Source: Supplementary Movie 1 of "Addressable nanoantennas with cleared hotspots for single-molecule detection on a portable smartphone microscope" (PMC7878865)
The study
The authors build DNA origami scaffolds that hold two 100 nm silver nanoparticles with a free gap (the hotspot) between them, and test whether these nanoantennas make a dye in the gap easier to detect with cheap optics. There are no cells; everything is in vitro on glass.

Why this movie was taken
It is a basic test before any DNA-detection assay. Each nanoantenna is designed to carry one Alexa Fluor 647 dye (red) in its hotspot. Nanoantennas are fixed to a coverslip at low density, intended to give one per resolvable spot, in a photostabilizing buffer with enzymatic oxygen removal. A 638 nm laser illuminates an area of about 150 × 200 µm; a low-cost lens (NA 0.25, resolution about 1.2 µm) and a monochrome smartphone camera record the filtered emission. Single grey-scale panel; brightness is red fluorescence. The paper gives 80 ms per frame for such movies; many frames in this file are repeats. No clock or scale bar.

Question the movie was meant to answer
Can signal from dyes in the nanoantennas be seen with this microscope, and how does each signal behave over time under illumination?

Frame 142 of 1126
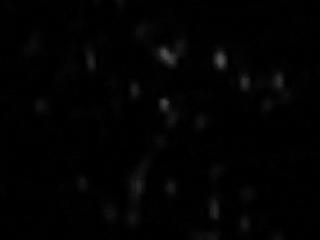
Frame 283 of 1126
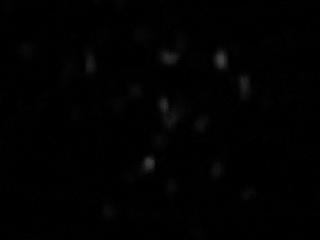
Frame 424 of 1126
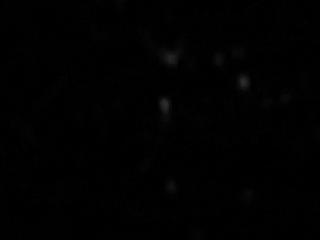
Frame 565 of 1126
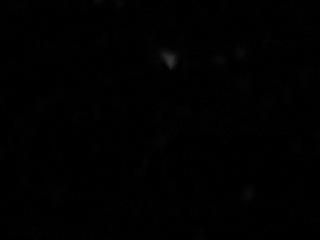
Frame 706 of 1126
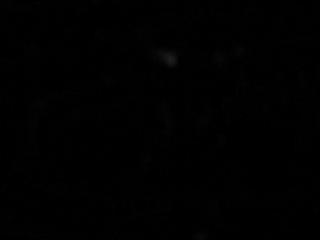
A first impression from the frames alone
A source returns at the brightest starting site after about 710 frames of darkness. Seen in the frames and notes: this compact source dominates at frames 1 and 33 and is lost in about two frames near 38. Its site is then empty in every sampled frame. A source switches on there near 748, holds for about 24 frames at roughly four fifths of the old output, and goes out near 772 in one step. Sheets at 740 and 772 bracket this spell and show only background. Established: red cyanine dyes have very long-lived reversible dark states. Inference: the original dye was shelved, not bleached. The near-original output would then mean the silver gap kept its enhancement throughout. A second dye on the same nanoantenna, dark until then, is the main alternative.

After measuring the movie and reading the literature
A dye blinks back after a minute dark
One spot, the brightest at the start, goes dark after 3 seconds, stays dark for 57 seconds, comes back for 2 seconds at about three quarters of its brightness and goes out again; the paper already plots this very event as trace 1 of Fig. 3e and calls such events long-time blinking.

The movie alone cannot identify the returning molecule: polarization, lifetime, buffer change and reactivation were not available. What can be checked is the event, its place and how often it happens.

The event is real. The spot at x=221, y=139, brightest at the start, emits steadily until frame 37, is gone by 39, is back by 749 and is gone by 773. At 80 ms per frame that is 3.1 s on, 56.8 s dark and 1.9 s on. It returns at 0.77 of its first level. Neighbours do not switch with it, nothing is saturated and adjacent kept frames are never identical.

It is rare. One of 40 starting spots here returned after 10 s or more; with Movies 2 and 3 the count is 2 of 102. The other is in Movie 3, dark about 53 s. A second spot here returned after 8.8 s.

Slow blinking of the one dye is the best reading, about 78%. In Movies 1-3, both late onsets after at least 5 s of darkness fall within 4 px of starting spots, which cover 2-3% of the field, and none lies beyond 8 px. Long dark states of this dye are described in oxygen-depleted buffers, though those buffers differ from this one.

Several results weaken it. The return is dimmer. Its centroid lies 1.1 px lower in the image; lit spots wander by 0.4 to 2.7 px, so this shows neither identity nor displacement. In Movie 5, a sandwich sample, two bright onsets appeared away from any starting spot, so new arrivals are possible there. Silver particles alone give a few spots in Supplementary Fig. 11b. A second dye in the same or an unresolved antenna stays possible. Preserved enhancement during the dark minute is untested.

The event is not new. Fig. 3e, trace 1, is this spot, circled in Fig. 3c: a drop within seconds, about 57 s dark and a slightly dimmer return of about 1.9 s. Trace 2 matches the spot at 150,162. Both traces are offset from the file by the same 0.6-0.7 s. The caption says 'long-time blinking events are visible', and the text cites Movies 1-3. Supplementary Fig. 9 has another trace with returns.

Verdict: a correctly timed observation and a sensible reading, already displayed and named by the authors. What remains is a level ratio, a position check and a return count, none of which changes the conclusion.

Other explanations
1. A second Alexa Fluor 647 on the same or an unresolved neighbouring nanoantenna, dark at first: about 17%. For: lower level; NA 0.25 cannot resolve it; the movie has no test that excludes it. Against: one-dye design, low density, and it must start dark and nearly match the brightness.
2. A dye strand, particle or contaminant arriving: about 4%. For: 2 late onsets away from starting spots in Movie 5; silver particles alone give a few spots in Supp. Fig. 11b. Against: 0 such onsets in Movies 1-3 by the same test; blank surface dark in Supp. Fig. 11a.
3. Splice, flicker, focus or compression: under 1%. Neighbours do not change with it, and the authors' trace shows it.

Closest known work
PMC7878865 (source, opened): nearest; the same molecule and event, plotted and called long-time blinking. Left over: exact dark time, level ratio, position check, and the return rate (2 of 102).
PMC7426933 (opened, passages): Alexa Fluor 647 switches repeatedly in sealed oxygen-depleted samples, with reduced dark states and almost no bleaching over 400 s; switching buffer, no silver.
PMC9921631 (opened, passages): single Alexa 647 on DNA origami with long dark states; thiol buffer, no silver.
PMC6538533 (opened, passages): cyanine dark state by thiol addition; different dye and buffer.
PMC12510279 (not opened): later NACHOS work.

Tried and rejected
- My first landing test used only areas dark at the start (6-39% of the field) and suggested no bright onsets in five movies. The wider test corrects this: 2 bright ones in Movie 5. The weak onset at 301,14 in a check does not pass the 5 s dark criterion.
- The claim of a 0.6 px residual displacement was dropped: lit spots wander as much (the script stopped at a seventh spot near the edge, after six were printed).
- Per-frame Gaussian fits gave negative backgrounds and were dropped; image registration gave inconsistent steps.
- Site light in the long dark time, 1.3 versus 0.65 grey levels in a nearby patch and 0.38 after the second loss, is small; neighbour glow is possible and it was not pursued.
- Only alternate frames exist here, so pairwise repeats were not tested.

